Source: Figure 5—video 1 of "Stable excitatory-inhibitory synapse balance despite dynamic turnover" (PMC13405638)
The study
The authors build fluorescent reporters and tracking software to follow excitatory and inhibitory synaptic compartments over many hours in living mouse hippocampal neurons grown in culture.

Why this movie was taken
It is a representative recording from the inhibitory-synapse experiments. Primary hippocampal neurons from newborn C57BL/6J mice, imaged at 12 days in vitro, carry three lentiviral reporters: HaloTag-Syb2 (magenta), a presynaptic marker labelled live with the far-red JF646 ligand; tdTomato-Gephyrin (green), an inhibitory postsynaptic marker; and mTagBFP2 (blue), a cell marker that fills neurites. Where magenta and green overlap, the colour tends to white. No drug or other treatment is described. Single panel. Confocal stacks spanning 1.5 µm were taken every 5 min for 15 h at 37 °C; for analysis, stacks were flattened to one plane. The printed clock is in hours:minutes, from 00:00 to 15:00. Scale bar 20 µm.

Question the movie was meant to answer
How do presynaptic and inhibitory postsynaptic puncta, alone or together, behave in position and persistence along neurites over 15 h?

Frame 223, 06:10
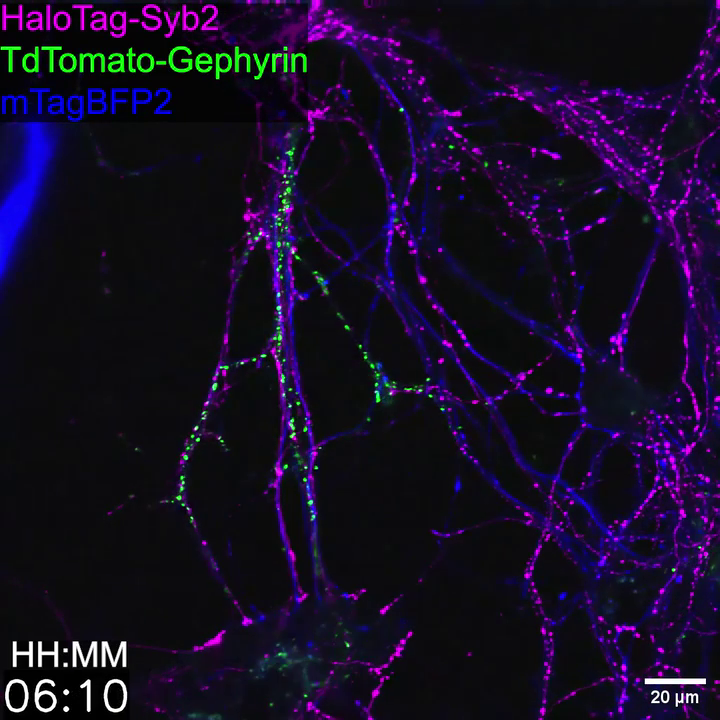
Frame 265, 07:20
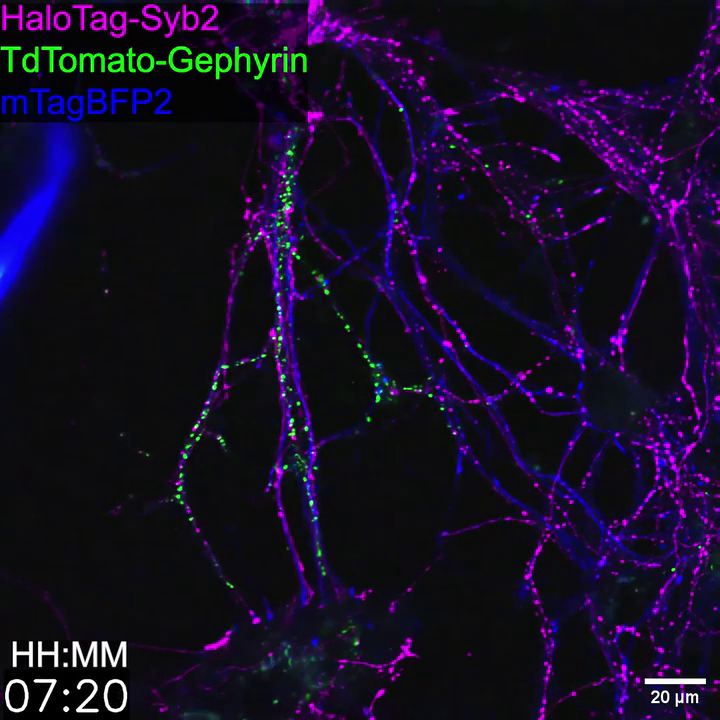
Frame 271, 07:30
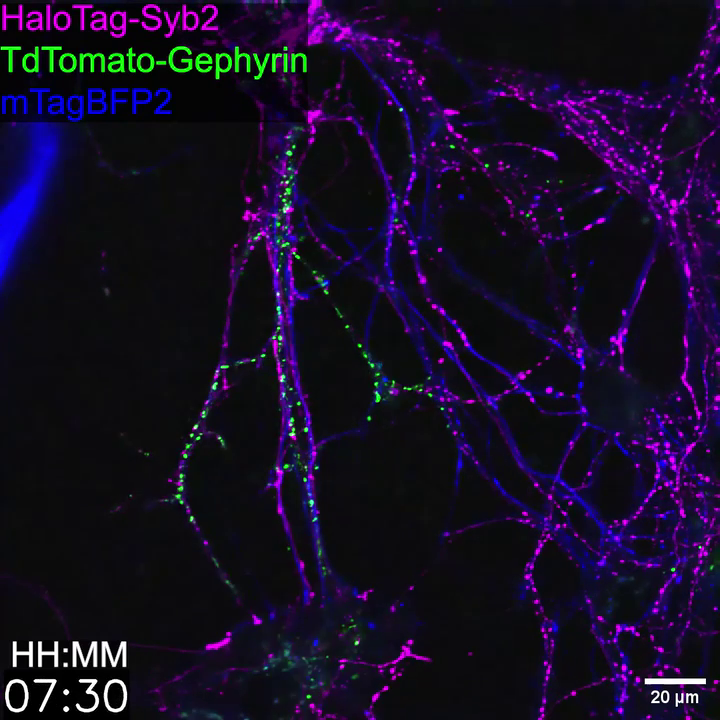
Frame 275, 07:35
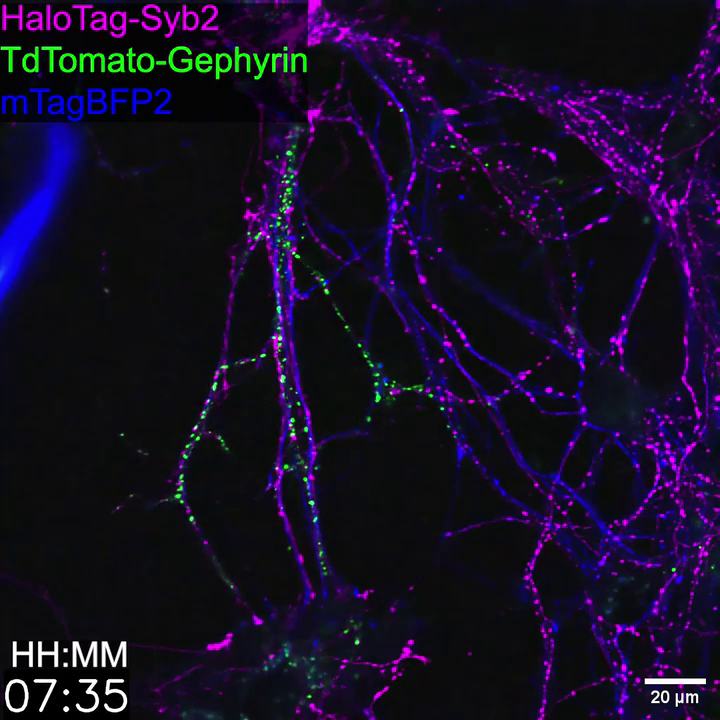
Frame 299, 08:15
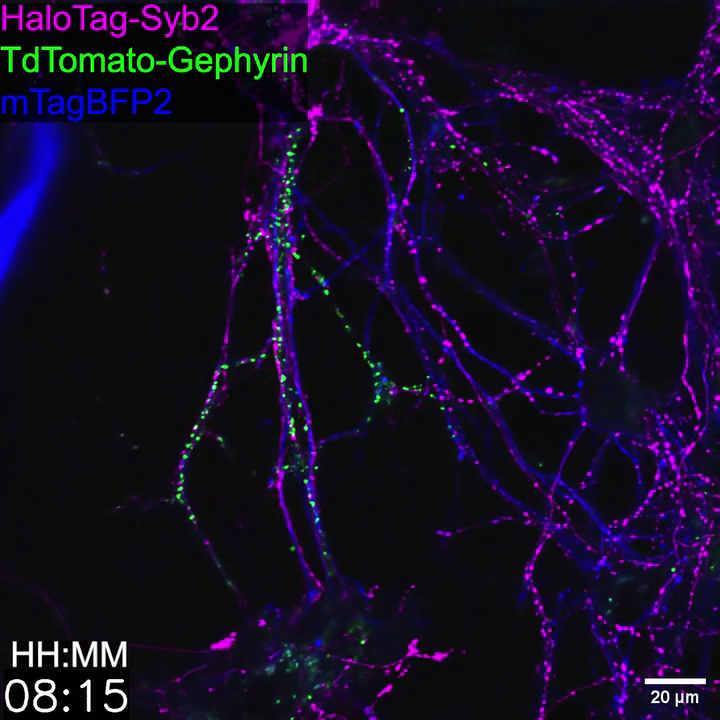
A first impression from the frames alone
Gephyrin puncta multiply over the cell body while clusters on the fascicle thin. Frames and notes: discrete gephyrin puncta over the lower cell body roughly double between 06:00 and 09:00 and stay numerous to 15:00, while the fascicle ends with about a quarter fewer resolvable clusters. The opposite trends argue against one field-wide change in brightness. Established: gephyrin clusters exchange scaffold molecules, and inhibitory synapses form on cell bodies as well as dendrites. Inference: inhibitory scaffold may be redistributed toward the cell body. The cell body also moves in this period, so its surface may simply enter the 1.5 µm imaged depth.

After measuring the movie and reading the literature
Spots double over one large moving cell
In one cell of one movie, green gephyrin spots double while dendritic gephyrin dims, but the other two colours also gain spots there and the timing does not fit transfer, so this is more likely a moving cell and neurites coming into view than scaffold moving to a cell body; the cause is untested.

What cannot be tested comes first. The published frames are flattened, so cell height is unknown, and no marker identifies the cell, its organelles or surface receptors. One testable part of my earlier reading failed: most added spots are not in territory newly covered by the spreading cell.

The counted trend is real, in one object of one movie. Green spots over the lower cell rise from 14 at 6 h to 21-22 by 7.5-9 h, and exactly double at a stricter threshold. Over 15 h the fascicle loses 23-33% of its clusters. Two other cell regions in the same movie do not gain spots, and neither do two cell bodies in the endogenous-gephyrin movie, where dendritic gephyrin also falls.

The inference of transfer is not supported. The fascicle signal decays from time zero and has lost a third before the step; its loss is about four times the lower cell's gain. The rise is not special to gephyrin either: Syb2 spots double and BFP spots rise about fourfold over the same area. Individual green spots there also become 2.3 times brighter, enough to account for much of the count increase, as coming into focus, or growing, would do.

The object itself is a dim blue veil 85 microns across, growing to 106, much larger than the roughly 20-micron cell bodies in the other movie (by eye). I infer a flat glia-like cell or several cells. It is seen to move and spread. My best reading, about 60%, is that changing height and shifting neurites bring existing structures into a 1.5-micron slab, while dendritic label declines separately.

Several results go against that reading or weaken it. Spots inside the originally covered area double by themselves, from 9.6 to about 19. Green steps up whereas Syb2 climbs smoothly, and their short-term fluctuations barely correlate. A perinuclear blue-green crescent breaks into dots, but the blue coincidence that suggested organelles also appears on genuine gephyrin dendrites in the other movie, so I no longer treat it as proof. Spots in the right-hand loop are not blue and could be real clusters; I give new or growing clusters about 20% as the main cause. Uniform dimming does not reproduce the fascicle loss, so bleaching is at most part of it.

The paper's Figure 5H already shows the dendritic decline, although its text calls density stable, and Figure 2 supplement 1 shows moving neurites. The nearest other paper I opened, PMC13225912, corrects for both bleaching and cell motion. What remains is one unexplained local rise. The unflattened stacks would decide it.

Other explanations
Real new or growing gephyrin clusters on a neurite or cell surface there, about 20%: for, gain inside the old area, non-blue loop spots, Syb2 also increasing; against, all channels rise, neurites visibly move, Syb2 overlap at green spots is unusable because of chroma blurring.
Rearranging perinuclear organelles holding reporter or autofluorescence as the main cause, about 12%: for, blue-green crescent beside a dark nucleus-like hole breaks into dots; against, the perinuclear box gains only 3-5 spots, and blue coincidence also occurs on real dendrites in the other movie.
Transfer of dendritic scaffold to a neuronal cell body, about 3%: for, opposite trends; against, a third of fascicle signal is lost before the step, fascicle loss is about four times the gain, 0 of 2 cell bodies repeat it. No test of transfer is possible without photoconversion.
Whole-field focus or display change, about 5%: against, background constant at 11 and other regions flat.

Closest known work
PMC13405638 (source; opened): same dendritic gephyrin decline plotted in Fig 5H and moving neurites in Fig 2-S1; cell-body spots are not treated.
PMC13225912 (nearest other paper; passages read): live gephyrin in hippocampal culture in similarly thin stacks for 1 h, with correction for bleaching and for cell motion; no dendrite-to-cell-body transfer in the passages read. Left as new: only an unexplained local rise in one object.
PMC3338568 (passages read): stimulus-driven gephyrin cluster dispersal; no somatic gain in the passages read.
PMC10067636 (passages read): lysosomal autofluorescence in mouse brain glia; different age and preparation, so only a precedent.
PMC12871624: preprint of PMC13225912, abstract only.

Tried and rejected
Sideways spreading as main source of new spots: rejected by counting inside the original area.
Blue coincidence as proof of organelles: withdrawn; the Fig 7 dendrites show it too.
Syb2 overlap as a synapse test: rejected, since video chroma blurring can raise red and blue equally at green spots.
Bleaching as sole cause of the fascicle count fall: the simulated dimming predicts far too few losses, though dim clusters could fade faster than the bright ones used for the ratio.
Frame-to-frame linking (0.59 over the perinuclear area, 0.82-0.85 in the fascicle): confounded by faint spots, so not used.

